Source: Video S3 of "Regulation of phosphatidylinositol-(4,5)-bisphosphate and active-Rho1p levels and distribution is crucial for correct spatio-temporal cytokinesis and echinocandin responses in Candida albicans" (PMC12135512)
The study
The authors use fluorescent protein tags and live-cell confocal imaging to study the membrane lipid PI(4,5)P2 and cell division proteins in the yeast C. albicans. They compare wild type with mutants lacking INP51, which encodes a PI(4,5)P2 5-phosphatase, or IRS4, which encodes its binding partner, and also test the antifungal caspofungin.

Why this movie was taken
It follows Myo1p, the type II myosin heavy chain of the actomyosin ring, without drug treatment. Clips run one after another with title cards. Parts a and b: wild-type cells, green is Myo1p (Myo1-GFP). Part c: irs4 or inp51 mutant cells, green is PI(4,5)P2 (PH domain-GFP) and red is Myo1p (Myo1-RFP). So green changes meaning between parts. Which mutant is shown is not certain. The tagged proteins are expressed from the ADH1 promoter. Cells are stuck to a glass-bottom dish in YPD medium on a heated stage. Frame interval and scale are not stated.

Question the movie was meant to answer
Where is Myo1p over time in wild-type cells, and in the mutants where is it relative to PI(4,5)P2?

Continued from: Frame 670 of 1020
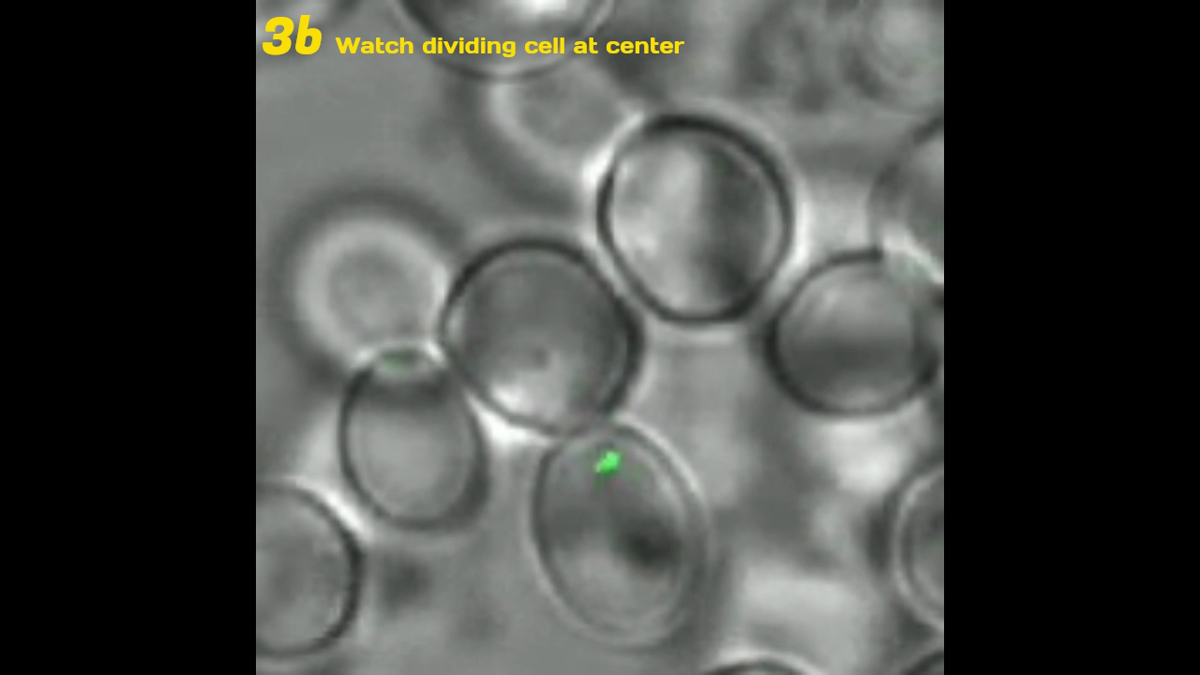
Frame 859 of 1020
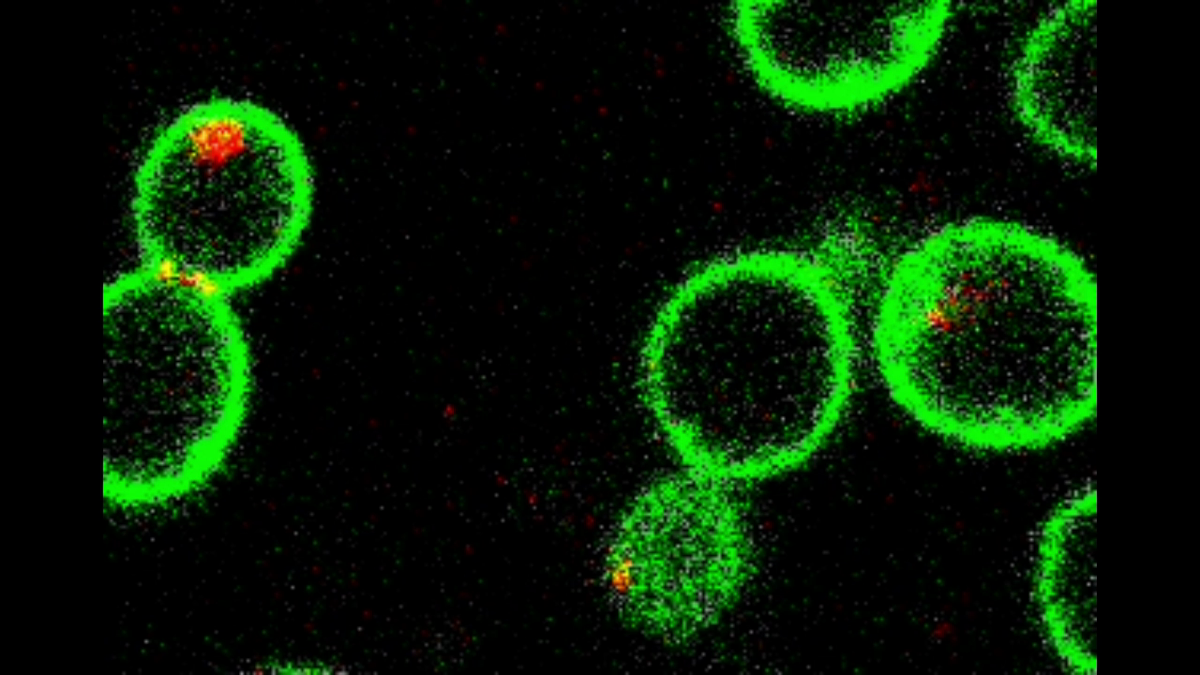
The mutant cells (irs4 or inp51) still place Myo1p at the division site while keeping PI(4,5)P2 around the whole plasma membrane. In the budded pair at the edge of the field, Myo1p forms a broken line across the neck, overlapping the lipid probe mainly at its two ends, as expected of an unclosed ring seen side-on. Losing this regulation therefore does not abolish neck recruitment.

The same bud holds a large Myo1p mass inside its far pole, beneath membrane with no obvious extra PI(4,5)P2. Wild-type buds also carried tip patches, so its position alone is not a mutant defect, and RFP-driven clumping could contribute.

The best candidate for abnormal association is the large round cell, where loose Myo1p lies beside a broadened PI(4,5)P2 zone. Obliquely cut membrane could mimic that zone, and probably explains the small bud's filled-in lipid signal, where Myo1p sits at the side. These are new cells, so nothing here shows movement or whether lipid recruits Myo1p.

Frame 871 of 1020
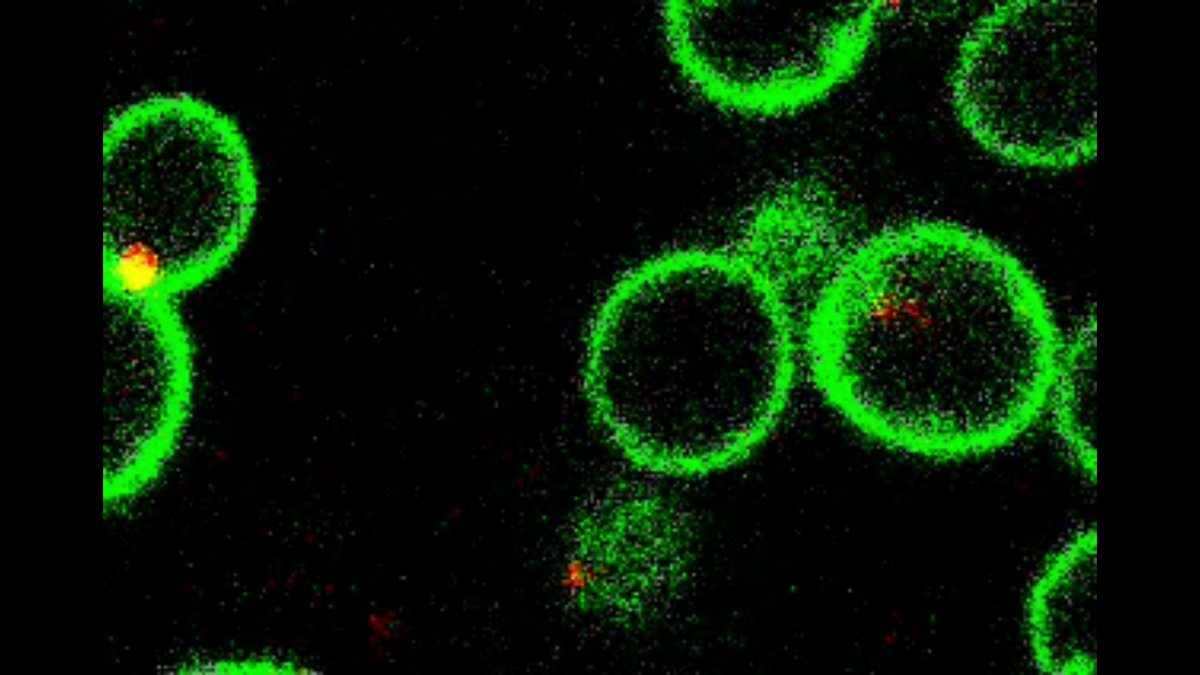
The mutant bud is finishing division in the same order as wild type: its neck ring narrows first, then the mobile Myo1p cluster arrives. The broken Myo1p line shortens to a single dot flanked by PI(4,5)P2-labelled membrane, as expected if the ring contracts while the plasma membrane grows inward. Meanwhile the cluster leaves the far pole, crosses mid-bud and packs against the daughter side of the neck. Polarity can therefore still be redirected to the neck in this mutant, probably along actin cables, and an inert RFP clump becomes less likely.

At mid-bud the cluster carries no detectable PI(4,5)P2, and it overlaps the lipid strongly only on reaching the division membranes. That argues against an internal PI(4,5)P2-rich compartment carrying it; the overlap could reflect lipid-dependent docking or simply arrival beside two closely packed membranes.

In the large round cell, Myo1p stays loosely scattered beside the broadened PI(4,5)P2 zone without forming a ring, so an abnormal association there remains unproven.

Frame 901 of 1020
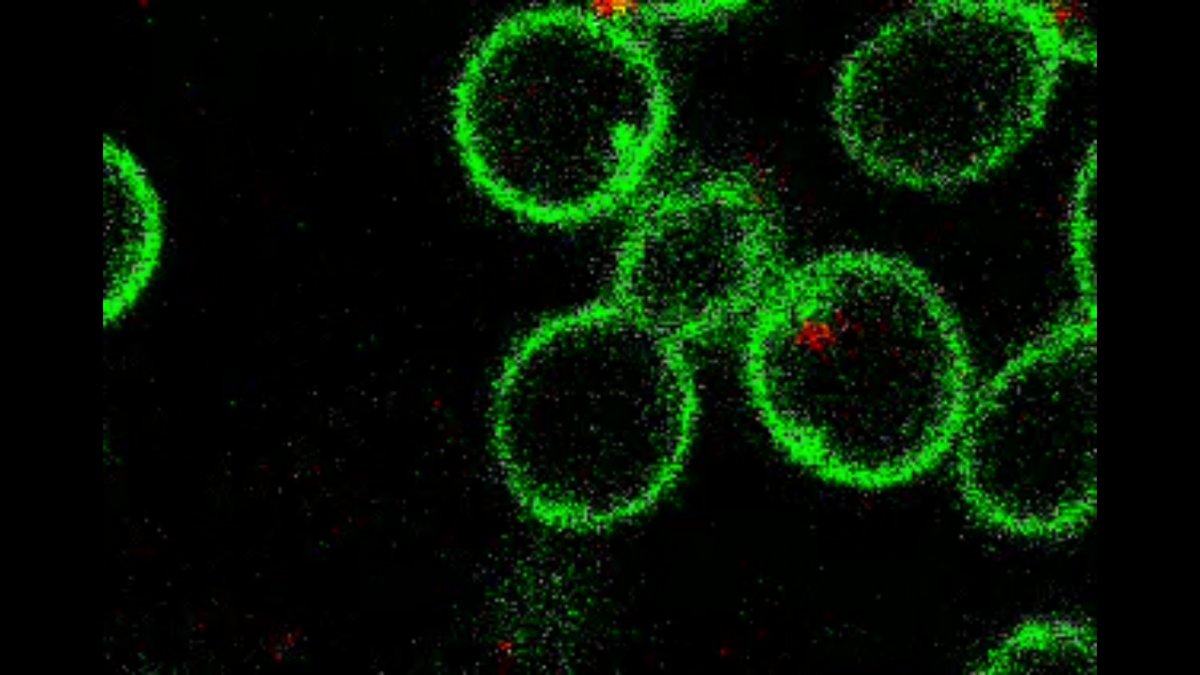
The mutant cells now show PI(4,5)P2 gathering without Myo1p. In the upper cell, a thickened patch of the lipid probe becomes a short, inward-pointing knob with no detectable Myo1p, so local PI(4,5)P2 is not enough to recruit it there. The knob is probably a plasma-membrane infolding, although a sharper focal plane may have helped reveal it. Thick lipid deposits also project inward from the membrane in other recordings of irs4 and inp51 mutants from the same study.

In the large round cell, Myo1p tightens into a patch touching the broadened lipid zone, then loosens and remains just inside as that zone thins. Their overlap is therefore transient, which weakens the abnormal-association idea, though focus or bleaching could contribute.

The bud between cells resolves from a haze into a larger hollow outline, apparently open to the lower-left cell, which suggests growth plus focal change. Its neck shows no clear Myo1p. The dividing pair drifts out of view with Myo1p still at its neck, so release cannot be followed.

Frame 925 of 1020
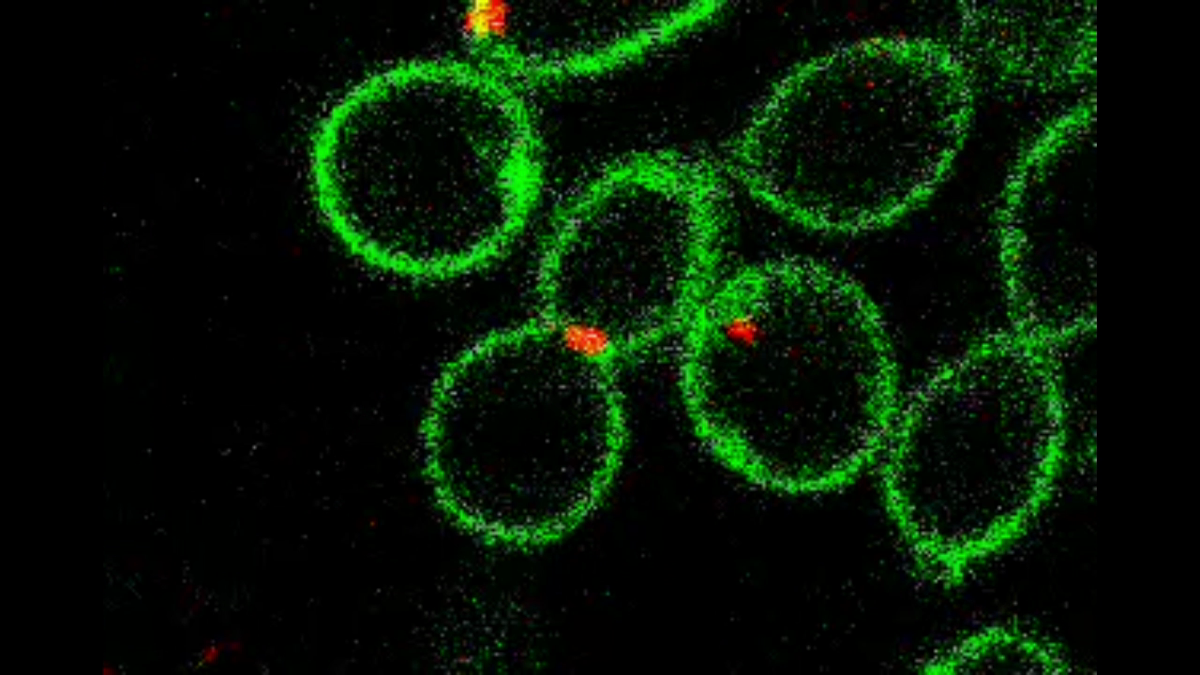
The mutant bud now delivers its mobile Myo1p cluster to the neck, so tip-to-neck redirection is not confined to one mutant cell. As the bud enlarges, faint Myo1p first becomes visible at the neck edge. The cluster then appears near the bud's far side wall and, by the next distinct image, lies across the neck, overlapping PI(4,5)P2 there. Such a rapid switch fits actin cables refocusing on the neck, probably with type V myosin, though the crossing is unresolved and the cluster may have entered from another focal plane.

In the upper cell, the inward PI(4,5)P2 knob flattens into a thick cortical patch, still without Myo1p. The infolding may have retracted, or tilted out of focus; either way, lipid enrichment alone still does not gather Myo1p.

The large round cell's Myo1p compacts just inside its membrane without forming a ring. A different, elongated cell enters beside the upper cell, with bright Myo1p at its tapered pole overlapping PI(4,5)P2. This is probably another division site or its remnant, but its partner cannot be identified with confidence. The earlier dividing pair has left at the opposite side of the field, so its release was not recorded.

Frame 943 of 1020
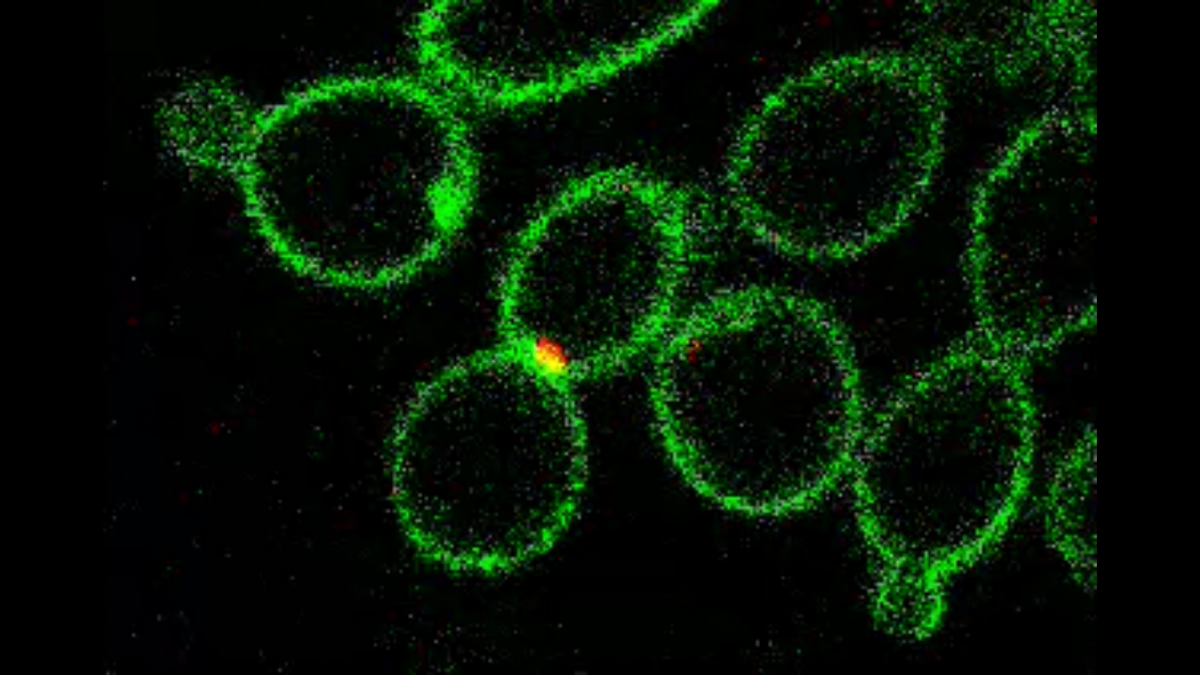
The mutant cells can still start new buds: the pointed tip of the cell at the lower right pushes out into a small bud, its PI(4,5)P2-labelled membrane continuous with the mother's. No Myo1p is detectable at its tip or neck, unlike the wild-type bud site where Myo1p came first. Weak RFP signal or a missed focal plane could explain this, so it is not yet a recruitment defect.

The upper cell also shows a hazy bud, opposite its persistent, Myo1p-free PI(4,5)P2 patch. The patch therefore does not mark this bud site. The bud's abrupt appearance suggests it came into focus already formed.

In the dividing pair, the Myo1p cluster compacts from a streak into a spot at the neck and overlaps PI(4,5)P2 more, much as the wild-type cluster tightened before release. Ingrowing membrane probably contributes. In the elongated cell above, Myo1p vanishes from the tapered pole between distinct images while the membrane there stays sharp, suggesting release, though its far end lies outside the field and focus remains possible. The round cell's Myo1p fades without forming a ring.

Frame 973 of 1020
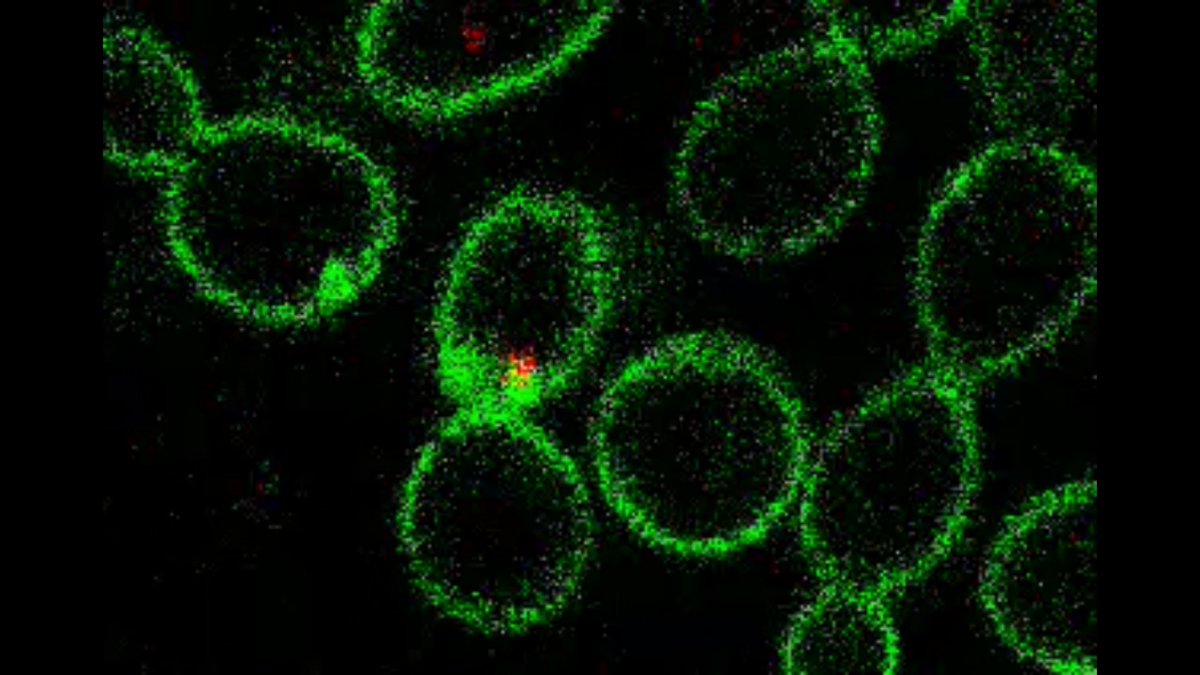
In the mutant daughter, PI(4,5)P2 accumulates beside the division site only after the Myo1p cluster has arrived and begun to leave. The cluster spreads briefly along the junction, rounds up and moves just inside the daughter, as in wild type. Two discrete lipid patches then thicken beside it, one at the junction and one on the adjoining side wall. Myo1p dims sharply in one image but has largely recovered by the next, so the dimming is probably focal. The overlap therefore looks more like proximity than lipid-driven recruitment. The patches may be membrane infoldings where the impaired phosphatase pathway cannot clear PI(4,5)P2 after cytokinesis, though a tilted daughter could exaggerate them. The upper cell's Myo1p-free patch persists, so such deposits can probably outlast Myo1p.

The lower-right bud enlarges two- to threefold in outline area with an open neck but still no detectable Myo1p. Bud growth evidently does not need a visible tip cluster, but dim RFP prevents calling the neck empty. The upper cell's bud now shows a large outline, reflecting refocusing and probably growth. The elongated cell above, whose pole had lost its Myo1p, now shows a compact Myo1p cluster away from the membrane without local PI(4,5)P2 enrichment, which strengthens the case for release into that cell.

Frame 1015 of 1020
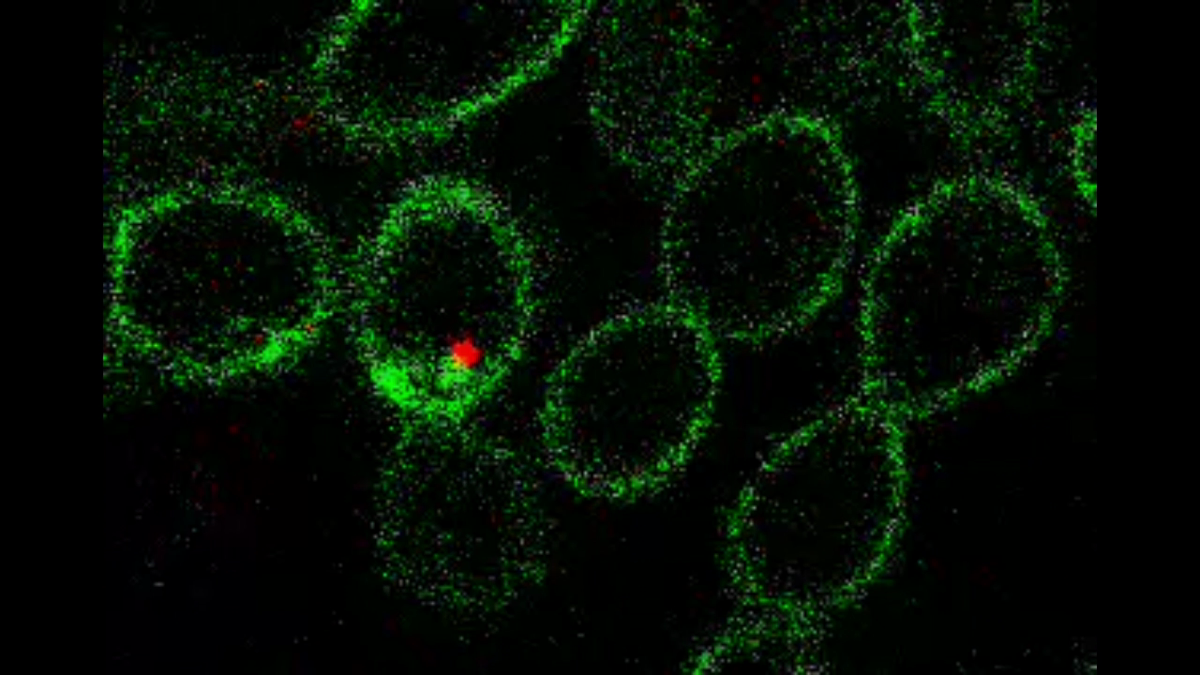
The mutant daughter keeps its Myo1p as a compact cluster after division, and the cluster gradually parts from one of the PI(4,5)P2 deposits. At first Myo1p caps an inward-pointing lipid knob at the former neck, overlapping it most early on and again briefly midway. It then lies just beyond the knob as a tighter cluster of similar brightness, with little lipid left within it. The field's membrane signal falls only slightly meanwhile, so bleaching alone does not explain the parting, though a tilt could contribute. The prolonged contact leaves room for transient tethering, beyond simple proximity. The knob is probably membrane left infolded after septation.

The side-wall deposit fades and strengthens again without gathering Myo1p, as expected if the daughter shifts in focus. The neighbour's persistent patch flattens into thick membrane, also without Myo1p. PI(4,5)P2 enrichment alone still fails to recruit Myo1p in these mutant cells.

In the elongated cell above, Myo1p loosens near the tapered pole and then shows just beyond it, within a hazy body below or above focus. That could be the cluster entering a new bud, but the link is not resolved. The dividing pair's mother goes out of focus, so full cell separation remains unconfirmed.

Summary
*C. albicans* places Myo1p at the bud neck early, probably on a septin scaffold, and the neck band is lost only after bud growth. In wild type, Myo1p held the neck from the small-bud stage (frames 133, 445) and marked future bud sites before buds were visible (by 265, 397 and 580). A second, compact Myo1p cluster sat near the bud tip or side wall, then moved to the daughter side of the neck as the neck band was lost. The band shortened and faded in two divisions (439, 616); in another it vanished without visible narrowing (265). The cluster then left the junction and stayed in the daughter (397, 661). Retained clusters apparently travelled to the next bud in both wild-type clips (397, 580). Actin cables and type V myosin probably carry them.

The mutant cells kept PI(4,5)P2 around the plasma membrane and repeated this order, pieced together from different cells: neck line and distal cluster (859), ring narrowing and cluster arrival (871), then, in a second pair, arrival and departure into the daughter (925–1015). PI(4,5)P2 knobs and patches also formed (901–1015). Frame numbers are not biological time, because the interval is unstated.

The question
The movie answers this partly. Wild-type localization is fairly clear: Myo1p occupies the neck, plus a mobile cluster at the bud tip, side wall, neck and then daughter interior (265–439, 445–661). In the mutant, Myo1p still reaches the neck and meets PI(4,5)P2 mainly where division membranes lie (859, 871, 925). Away from the neck, the two mostly separate: lipid patches lack Myo1p (901–1015), and Myo1p lies inside without local lipid (871, 901, 973). The exception is prolonged contact with a lipid knob after division, which ends with little overlap (973–1015). Whether lipid recruits or tethers Myo1p is unresolved: this movie has no wild-type two-marker clip, the tags differ, focus drifts and mutant identity is uncertain.

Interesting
1. The daughter keeps a Myo1p cluster after division (wild type 397, 661; mutant 1015). It could be inherited cargo reused at the next bud, or an aggregate of ADH1-driven excess. I am confident of the retention, less so of its normality. Tag Myo1p at its native locus, photoconvert the cluster, and disrupt actin cables or type V myosin.

2. Inward PI(4,5)P2 deposits form without Myo1p, and others appear near the former neck after cluster arrival (901, 973–1015). They may be infoldings left where lipid clearance is impaired. Confidence is moderate, as tilt can mimic thickening. Use z-stacks, a second membrane marker, electron microscopy, and wild-type and complemented controls.

3. A mutant bud grew with no detectable Myo1p at its tip or neck (943–973), whereas wild-type bud sites carried Myo1p beforehand. Bud growth may not need early Myo1p, or RFP was too dim. Confidence is low. Image native Myo1p with a septin marker in three dimensions, and deplete Myo1p conditionally.

